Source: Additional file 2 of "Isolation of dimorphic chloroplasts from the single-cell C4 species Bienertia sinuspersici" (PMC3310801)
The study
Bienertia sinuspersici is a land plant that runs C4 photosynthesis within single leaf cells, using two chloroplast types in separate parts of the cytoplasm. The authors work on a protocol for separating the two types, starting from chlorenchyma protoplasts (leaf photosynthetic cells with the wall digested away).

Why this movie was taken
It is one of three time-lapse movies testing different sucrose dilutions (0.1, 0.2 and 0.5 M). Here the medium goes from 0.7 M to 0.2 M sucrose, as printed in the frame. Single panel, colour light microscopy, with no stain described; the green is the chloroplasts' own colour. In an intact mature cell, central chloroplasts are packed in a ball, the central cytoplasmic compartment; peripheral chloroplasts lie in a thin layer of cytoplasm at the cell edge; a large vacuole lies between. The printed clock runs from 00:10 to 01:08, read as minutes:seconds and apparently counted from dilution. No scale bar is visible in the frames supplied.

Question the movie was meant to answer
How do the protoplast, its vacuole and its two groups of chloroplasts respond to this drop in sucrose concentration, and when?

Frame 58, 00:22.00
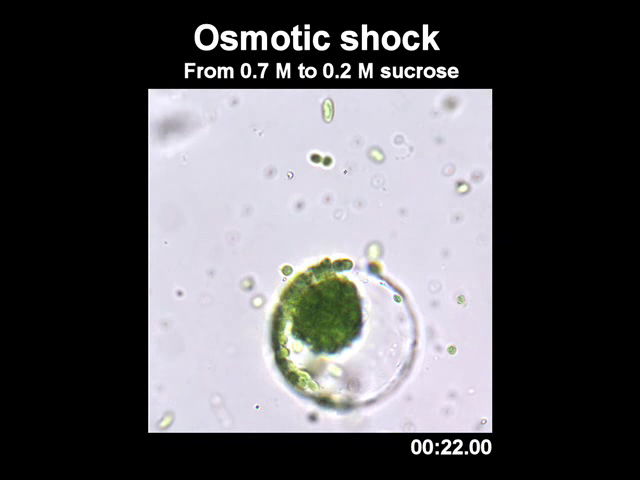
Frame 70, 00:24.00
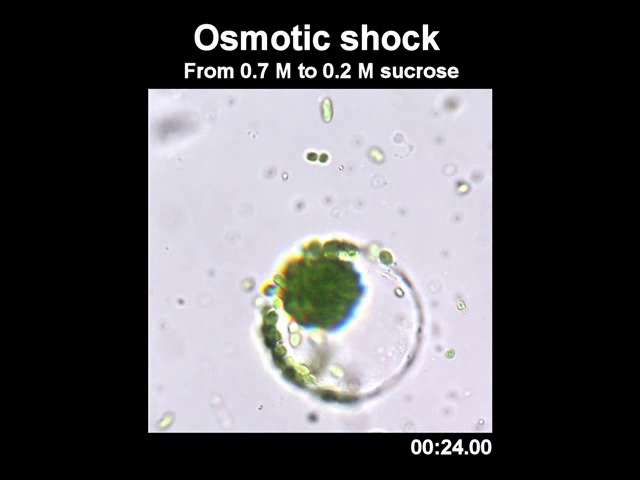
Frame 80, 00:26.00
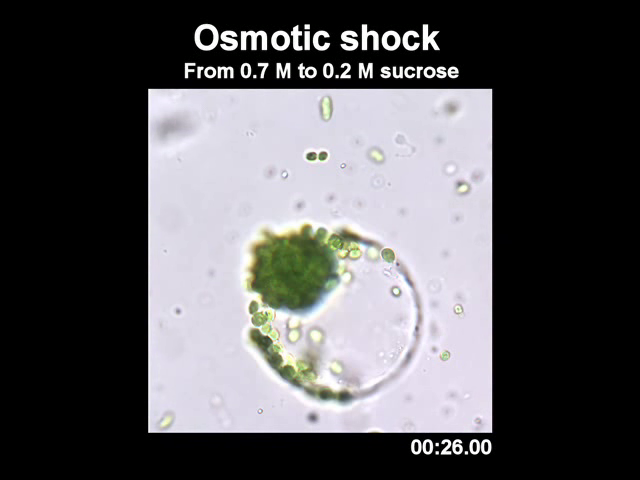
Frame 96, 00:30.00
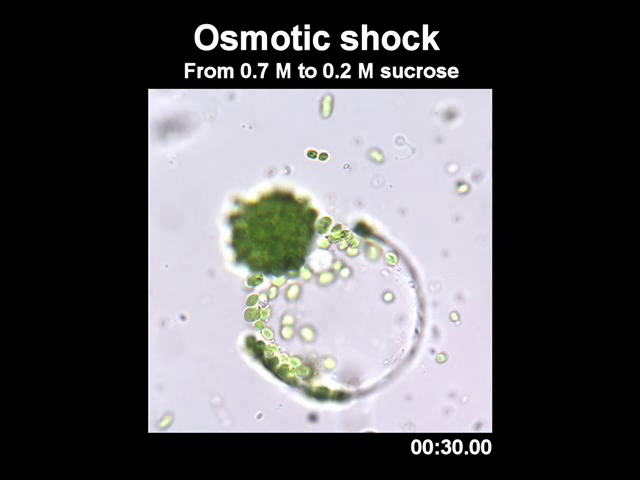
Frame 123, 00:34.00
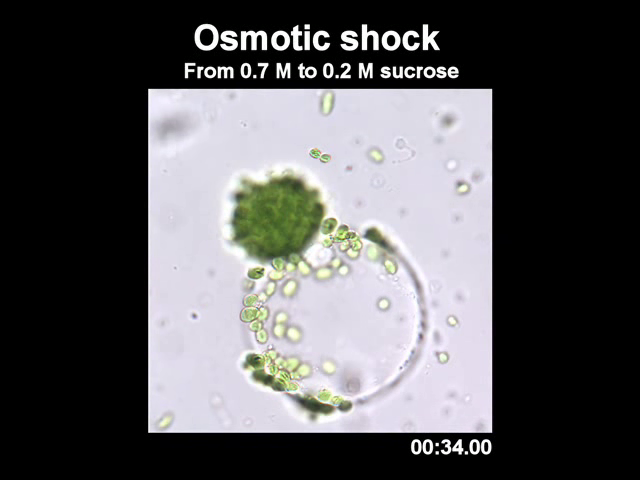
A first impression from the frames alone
Central compartment leaves whole, widens by about a quarter and sheds no chloroplasts for about 46 s outside the plasma membrane. The frames show the ball squeezed through the tear, flattened on its vacuole side at 00:26, round again by 00:30, then beaded and grape-like once in focus from 00:44. Its chloroplasts stay packed in dilute medium without a cell boundary. In intact Bienertia cells, microtubules are known to support this compartment. Re-rounding after squeezing suggests an elastic network. Widening without dispersal suggests a matrix that stretches or chloroplasts that swell in place. The cause is inferred, and part of the apparent change in texture and width is focus.

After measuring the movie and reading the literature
Chloroplast ball leaves burst cell and stays together
In two of two filmed cells that burst in dilute sugar solution, the central ball of chloroplasts came out in one piece and stayed packed to the end of the film, as the authors report; it probably widened, but by an amount these films cannot fix, and no spring-back to a round shape was measured.

What could not be tested comes first: these films carry no membrane or cytoskeleton label and no depth, so neither cause nor volume is measured, and the claimed widening by a quarter did not survive its control.

In a Bienertia leaf cell the central chloroplasts form a dense ball. In 0.2 M sucrose this wall-less cell bursts between 00:22 and 00:28, and the ball comes out whole and stays packed for about 40 s. The same happens in the 0.1 M movie, so 2 of 2 lysed cells agree, one per dilution. The authors report it, with about 98% central compartments recovered at 0.2 M in three experiments.

Before lysis only the vacuole side of the ball has a clean edge. A circle on that arc gave 71-72 px against 92 px later, but repeated on matching arcs it gives anything from 74 to 150 px late on, and a sweep round the finished ball returns 78-128 px. Whole outlines give +7 to +13%, with rim chloroplasts inflating the start. Chords range from -4 to +26%. Widening is probable, its size unresolved. In the other movies the mask grows 20% at 0.1 M and does not grow in the unlysed 0.5 M cell. Once in focus, the 0.2 M ball holds its size.

The elastic reading is unsupported. Axis ratios are 0.96 at 00:26 and 0.89 at 00:30, and the colour channels are displaced by 3-5 px while the ball moves. A flattened ball before lysis does appear in Figure 4B, in another cell, so brief compression is plausible; recoil was not measured. 'Sheds no chloroplasts' holds for the visible surface after 00:44 only; one chloroplast at its margin at 00:28 was left behind, of unknown origin.

The best explanation is the paper's: a cluster without a bounding membrane (EM, data not shown), held by cytoskeleton, whose chloroplasts may swell. Balls still need pipetting apart after 10 min on ice. That swelling causes the widening is my inference, at about 55%; free chloroplasts showed no clear change, and flattening, release from compression or edge choice remain open. A thin surviving membrane is not excluded.

The observation is mostly in the source paper; only a rough diameter course is added, and it cannot stand alone. Confocal volumes during the same dilution would settle it.

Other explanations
For the widening (sharing the remaining 45%):
1. Edge choice, focus and rim overlap, about 25%. For: arc fits unstable and some chords show no growth; sharpness triples around 00:44. Against: the 0.1 M ball also widens, though its focus changes too.
2. Flattening on the slide or release from compression inside the cell, wider in plan with no volume gain, about 20%. For: only projections exist; mean green rises from 104 to 126, which a thinner path or focus could give; Figure 4B shows a ball flattened against the plasma membrane in another cell before lysis. Against: no direct test.
For the cohesion:
3. A surviving tonoplast or plasma membrane holds the ball, about 15%. For: Figure 1D draws plasma membrane still partly round it; bright-field cannot exclude a thin membrane. Against: surface beads project singly with no visible envelope; EM statement, data not shown.
4. An elastic network with recoil, about 5%. For: straight edge at 00:26. Against: axis ratios do not recover, motion distorts those exposures.

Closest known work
Nearest opened: PMC3310801 (the source): same whole release, retained packing at 0.2 M, loosening at 0.1 M, membrane statement, cytoskeleton and swelling proposals. What is left as new is only a rough width over time, and it is not reliable. PMC3904190 (opened in passages): says the two domains in protoplasts depend on cytoskeleton integrity; no osmotic release. PMC6927967 (opened in passages): EM of the packed central cluster; no swelling or mechanics. PMC1560926, Chuong 2006 (tried, not readable): known only through citations. PMC7076399 (abstract only): actin-dependent chloroplast clustering in Arabidopsis; no lysis. Searches on plant chloroplast swelling found nothing relevant.

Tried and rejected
Short-arc circle fit as a width measure: failed its same-arc and sweep tests, so the +28% from a check is withdrawn. Whole-mask and radial outlines: rim-contaminated, kept as rough values. Free-chloroplast swelling: inconclusive. Elastic re-rounding: axis ratios go the other way. Expansion after 00:44: rejected by patch tracking. Could not be run: volume, membrane label, cytoskeleton drugs.

